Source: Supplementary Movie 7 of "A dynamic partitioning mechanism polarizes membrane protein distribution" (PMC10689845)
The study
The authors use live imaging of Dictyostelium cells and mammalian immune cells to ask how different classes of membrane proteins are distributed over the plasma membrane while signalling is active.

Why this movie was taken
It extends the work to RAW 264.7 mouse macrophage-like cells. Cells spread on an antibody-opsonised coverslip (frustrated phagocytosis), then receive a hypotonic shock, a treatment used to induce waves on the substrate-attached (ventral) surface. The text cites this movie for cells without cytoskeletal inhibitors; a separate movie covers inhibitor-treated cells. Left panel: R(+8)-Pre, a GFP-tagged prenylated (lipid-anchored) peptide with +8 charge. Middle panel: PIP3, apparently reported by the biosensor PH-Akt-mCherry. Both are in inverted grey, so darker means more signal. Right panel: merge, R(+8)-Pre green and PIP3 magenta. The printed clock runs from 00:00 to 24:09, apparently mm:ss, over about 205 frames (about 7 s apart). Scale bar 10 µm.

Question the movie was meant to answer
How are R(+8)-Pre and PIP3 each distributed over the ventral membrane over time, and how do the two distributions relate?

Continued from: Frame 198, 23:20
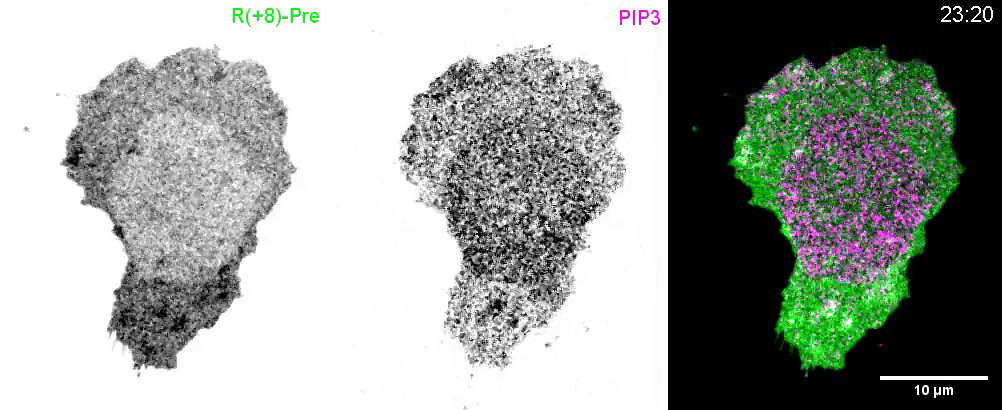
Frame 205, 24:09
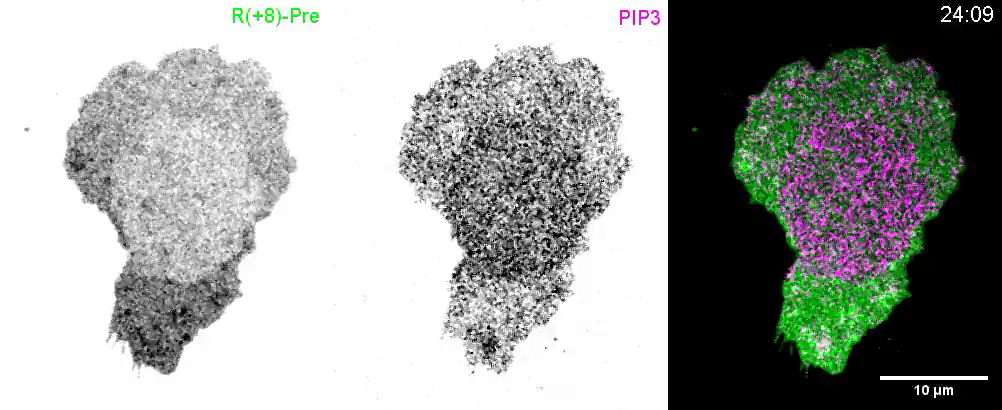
The macrophage shifts its isolated PH-Akt patch toward the lobe tip. The patch in the middle of the lobe splits into smaller spots by 23:27 and weakens by 23:41. By 23:48 a compact patch sits near the tip, about 3.5 µm away, and persists to 24:09 as the tip becomes more pointed and gains roughly 0.5 µm. The gap suggests a new local ruffle or PI3K burst rather than continuous wave travel, though a brief wave cannot be excluded. R(+8)-Pre stays in the patch and across the lobe, so local PH-Akt gain again does not expel it.

The broad lamella re-forms a sharp border by 23:55, then loses it as R(+8)-Pre drops by about 30% in the lamella and a quarter in the centre, but much less in the lobe. PH-Akt falls slightly in both lamella and centre. This fits fluctuating focus or tilt better than spreading PIP3.

Over the whole movie, the macrophage's domains are clearly complementary for most of the time, but not from 10:30 to about 14:00, nor in the lobe, where peptide level did not follow PH-Akt. The largest traceable border shift, out of the lobe, ran at 1–2 µm/min, a wave-like speed, though no wave crossed the cell. That is compatible with charge-dependent sorting between signalling states, but cell thickness, lifting and tilt remain unresolved alternatives.

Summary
A macrophage spreading on antibody-coated glass signals through Fcγ receptors and, as known from other work, activates PI3K to make PIP3. Here the ventral membrane holds two domains from 00:00: a PH-Akt-rich, R(+8)-Pre-poor centre and an R(+8)-Pre-rich, PH-Akt-poor margin. The domains move with the cell as it remodels. By 05:01 the narrow-rimmed end has become a lobe, which lengthens by about 8 µm until 10:16. R(+8)-Pre-rich sheets spread first and the PH-Akt-rich centre fills them later. Between 10:16 and 10:23 outline and PH-Akt pattern jump at both ends, through a sudden contraction or a pause in recording. PH-Akt is then strongest in the lobe, yet the lobe barely advances, until a smaller jump at 12:57 begins to undo this. From about 16:41 to 21:56 the centre withdraws roughly 6–7 µm at 1–2 µm/min, leaving the lobe spread. PH-Akt later returns to the lobe, ending in a compact patch near its tip at 24:09. No wave crosses the cell, but this retreat is nearly as fast as RAW 264.7 phagocytic rings, about 2.4 µm/min (PMC12111861). The domains therefore shift over minutes, through signalling, movement of the cell body, or both.

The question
Partly. PH-Akt is mainly central, R(+8)-Pre mainly peripheral at about twice its central level, and the two are clearly complementary while their border moves for most of the movie (00:00, 05:01, 16:13). Even the PH-Akt-weak spot inside the centre holds 20–40% more R(+8)-Pre. Three things limit this. From 10:30 to about 14:00 the cell-wide complementarity is largely lost, because the lobe is high in both. In the outer lobe PH-Akt falls by half between 16:41 and 18:54 without peptide gain, and at 22:00–24:09 PH-Akt rises about threefold without peptide loss. Repeated dips in R(+8)-Pre, shared by an off-cell speck, are largely optical. The pattern is compatible with the positively charged peptide leaving PIP3-rich membrane, as expected if inner-leaflet negative charge falls in active regions, even without an actin cytoskeleton (PMC12380181). A companion movie, apparently of the inhibitor-treated cell, helps: its PH-Akt border retreats about 9 µm in 3.5 min while the cell outline there hardly moves, and R(+8)-Pre becomes relatively stronger behind it. That favours a moving signalling border over crawling of the cell body. Thickness is still not excluded here, because there is no neutral membrane or cytosolic marker, and PH-Akt cannot separate PIP3 from PI(3,4)P2.

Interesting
1. *New sheets spread before PH-Akt fills them (06:18–09:48), and strong PH-Akt from 10:30 to 12:50 brings little advance.* High PIP3 may not be needed to extend this lamella, or a brief pulse was missed. The order is fairly certain, the meaning is not. Test: image actin and active Rac together with PIP3, and inhibit PI3K acutely.

2. *The centre leaves the lobe while the lobe stays spread (16:41–21:56).* Adhesion may outlast PIP3 or the overlying cell body. I am confident of the uncoupling, but not of its cause. Test: add paxillin, a cytosolic marker and a neutral membrane marker, with TIRF and side-view imaging.

3. *PH-Akt can rise without peptide loss, in compact patches (07:28, 10:23, 24:09) and across the whole lobe (22:45–24:09).* These could be folds and thickening, or PI3K activity too weak or brief to displace the peptide. Folding seems likelier for the patches, with moderate confidence; the lobe-wide rise is open. Test: compare a neutral membrane marker and a PH-Akt mutant that cannot bind PIP3; a fold should raise the membrane marker too.

